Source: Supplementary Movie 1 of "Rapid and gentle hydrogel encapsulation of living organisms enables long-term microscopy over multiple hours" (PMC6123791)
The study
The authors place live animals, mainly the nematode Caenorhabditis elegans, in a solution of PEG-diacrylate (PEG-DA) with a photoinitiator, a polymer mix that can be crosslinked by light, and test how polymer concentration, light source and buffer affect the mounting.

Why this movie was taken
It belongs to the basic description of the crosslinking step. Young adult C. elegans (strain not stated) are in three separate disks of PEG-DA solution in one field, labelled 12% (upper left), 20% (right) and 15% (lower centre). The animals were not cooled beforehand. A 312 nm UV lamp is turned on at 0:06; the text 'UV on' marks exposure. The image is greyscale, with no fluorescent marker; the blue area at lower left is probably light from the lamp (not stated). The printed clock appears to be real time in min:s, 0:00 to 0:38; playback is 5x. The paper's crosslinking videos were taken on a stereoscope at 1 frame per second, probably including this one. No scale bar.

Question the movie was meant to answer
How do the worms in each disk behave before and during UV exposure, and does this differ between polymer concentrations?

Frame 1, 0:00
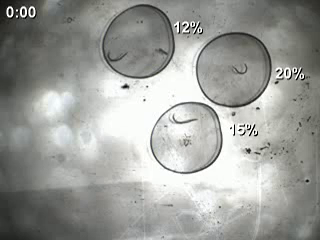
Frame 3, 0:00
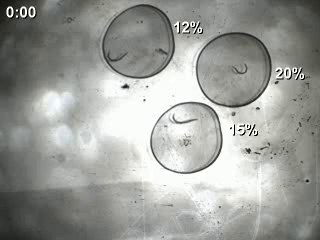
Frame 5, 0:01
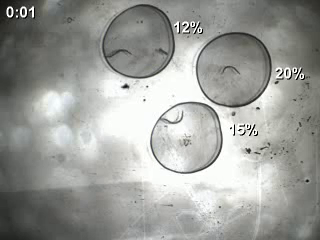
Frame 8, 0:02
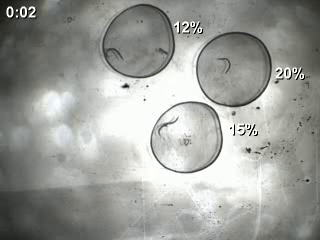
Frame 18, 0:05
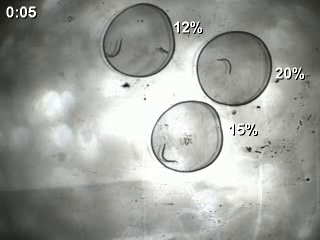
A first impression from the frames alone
Two of three worms switch from staying in place to net travel around UV onset. The notes judged the UV response from poses and found none, but position gives a different picture. From 0:00 to about 0:06 the 12% worm flips its bends repeatedly yet stays by the same part of the rim. From 0:06-0:07 to 0:12-0:13 it moves along the rim in one direction at nearly every step. The 20% worm likewise bends, coils and turns near the disk centre until 0:06-0:07, then moves outward and is near the rim by 0:10. The 15% worm was already travelling. C. elegans is known to sense short-wavelength light and reactive oxygen, so a photophobic shift from swimming on the spot to directed travel is possible. Early thickening of the polymer could also raise thrust before gelation, or this could be a chance change of course in two animals.

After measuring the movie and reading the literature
Two worms speed up as UV comes on
When the UV lamp came on, two of three swimming worms began covering ground two to three times faster for a few seconds before the gel trapped them, but with two animals, six seconds of baseline and no lamp-off control this may be the known worm escape from UV or a coincidence.

What would settle the cause cannot be tested here: there is one lamp onset, three worms, no sham lamp, no mutants, and the only other movie shows worms already embedded.

Three uncooled worms swim in separate drops of unset polymer, and a UV lamp comes on at 0:06. The first reader saw two of them change from staying put to travelling. I tracked all three. The file contains one real picture per second, so the baseline is six pictures.

Two of three worms speed up. The 12% worm's centre moved on average 3.3 px per second before and 9.5 px per second over the next four seconds, and it then followed the rim one way until the gel stopped it. Its earlier stillness was not free swimming on the spot: it was at the same piece of rim in seven of seven pictures. Yet contact alone does not hold a worm back, since the 15% worm travelled at the rim.

The 20% worm rises in the same second, from 4.6 to 9.7 px per second. It does not become more directed: it heads across the disk, then up, then back left. It had also moved equally fast in the first second of the movie, before any UV, and the difference weakens to p 0.20 when its gelling steps are included. The 15% worm cruises at 10-12 px per second throughout, with no change. So the supported statement is 'two slow worms sped up to the cruising pace of the third'. A switch to directed travel holds for one of three.

The shared timing is suggestive. Models of independent switching, set from these same data, give it about 0.6-6% within a second; without requiring the timing, two worms being faster afterwards arises in 1-21%. Light-evoked acceleration is well established: about four-fold in wild type under blue light and nearly lost in lite-1 mutants, and light restores swimming in drugged worms. The source paper itself says exposures like these alter locomotion speed through LITE-1, but its Fig. 2 and Supplementary Fig. 2 plot only time to immobilisation.

Swimming worms also switch state spontaneously. Thickening polymer fits poorly because speed soon falls and the 15% worm does not gain. A small shift of the view ends two seconds before the lamp, so handling is possible but mistimed.

I put a known UV escape (42%) and coincidence with geometry (40%) as near equals. If real, it is ordinary biology in a new setting.

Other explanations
1. Coincidence plus geometry, about 40%. For: the 12% worm was at one spot of the rim in 7 of 7 samples up to f20, then slid along it; the 20% worm had a fast step at the start and coils at f14. Against: same one-second interval in both; and rim contact alone does not stop travel, since the 15% worm travels at the rim (f2-f23) and the 12% worm is still within about 2 px of it in f23-f29 while moving.
2. Lamp handling, vibration or heat, about 11%. For: a small shift of the view ends about 2 s before UV; the lamp is handheld. Against: no shift at onset itself; speeds do not rise after the earlier shift.
3. Early thickening of the polymer giving more thrust, about 4%. For: the paper says viscosity rises during exposure. Against: the rise comes in the first one or two seconds and speed then falls; the 15% worm does not gain.
4. Photoinitiator radicals sensed as oxidant, about 3%; not separable here from direct light sensing.
5. Tracking or display artefact, below 1%: visible by eye, stable over 18 settings.

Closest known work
Nearest: PMC12135013 (opened at passages): blue light raises crawling speed about 4-fold in wild type, 1.2-fold in lite-1. Same: light makes worms faster. Differs: agar, blue light, many animals.
PMC6123791 (source, opened): states LITE-1-linked speed change at such doses; does not measure it here.
PMC13110406 (opened at passages): UV 395 nm or blue light makes ivermectin-paralysed worms swim, lite-1-dependent. Differs: drugged animals, strong UVA.
PMC7755287 (opened at passages): a 2 s UVA pulse on the head evokes reversal, scored within 3 s after the pulse. Differs: local pulse, reversal.
PMC7478975 (opened at passages): spontaneous switching between active and inactive swimming, residence times from subsecond to tens or hundreds of seconds. Supports chance switching; differs in that here the worms stayed active.
PMC2834598 (abstract only): episodic swimming and quiescence.
The source's ref. 42 was not identified or read.
Left as new: only the setting, untreated worms swimming in unset PEG-DA under 312 nm, and that rests on 2 of 3 worms with cause untested.

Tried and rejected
Directed travel in the 20% worm: not supported, path curves and straightness does not rise. A run beginning before UV: not found, best change point f20 to f23 in both worms. Camera shift as cause: at most 1.2 px, ends 2 s before onset. Blue-patch brightness as dose: it varies from sample to sample, probably lamp flicker aliased at 1 fps, not used. Bend frequency and head direction: not measurable. A first rim-contact mask could not tell contact from nearness for the 12% and 15% worms; redone with a fitted rim, where the 20% worm serves as the negative case. Rim contact as a complete explanation: not supported, worms also travel at the rim. A first chance model used a threshold tuned to the data; looser thresholds give up to 5.8% within 1 s. PMC2494560 was not available. Searches on C. elegans wall following in drops found nothing close.

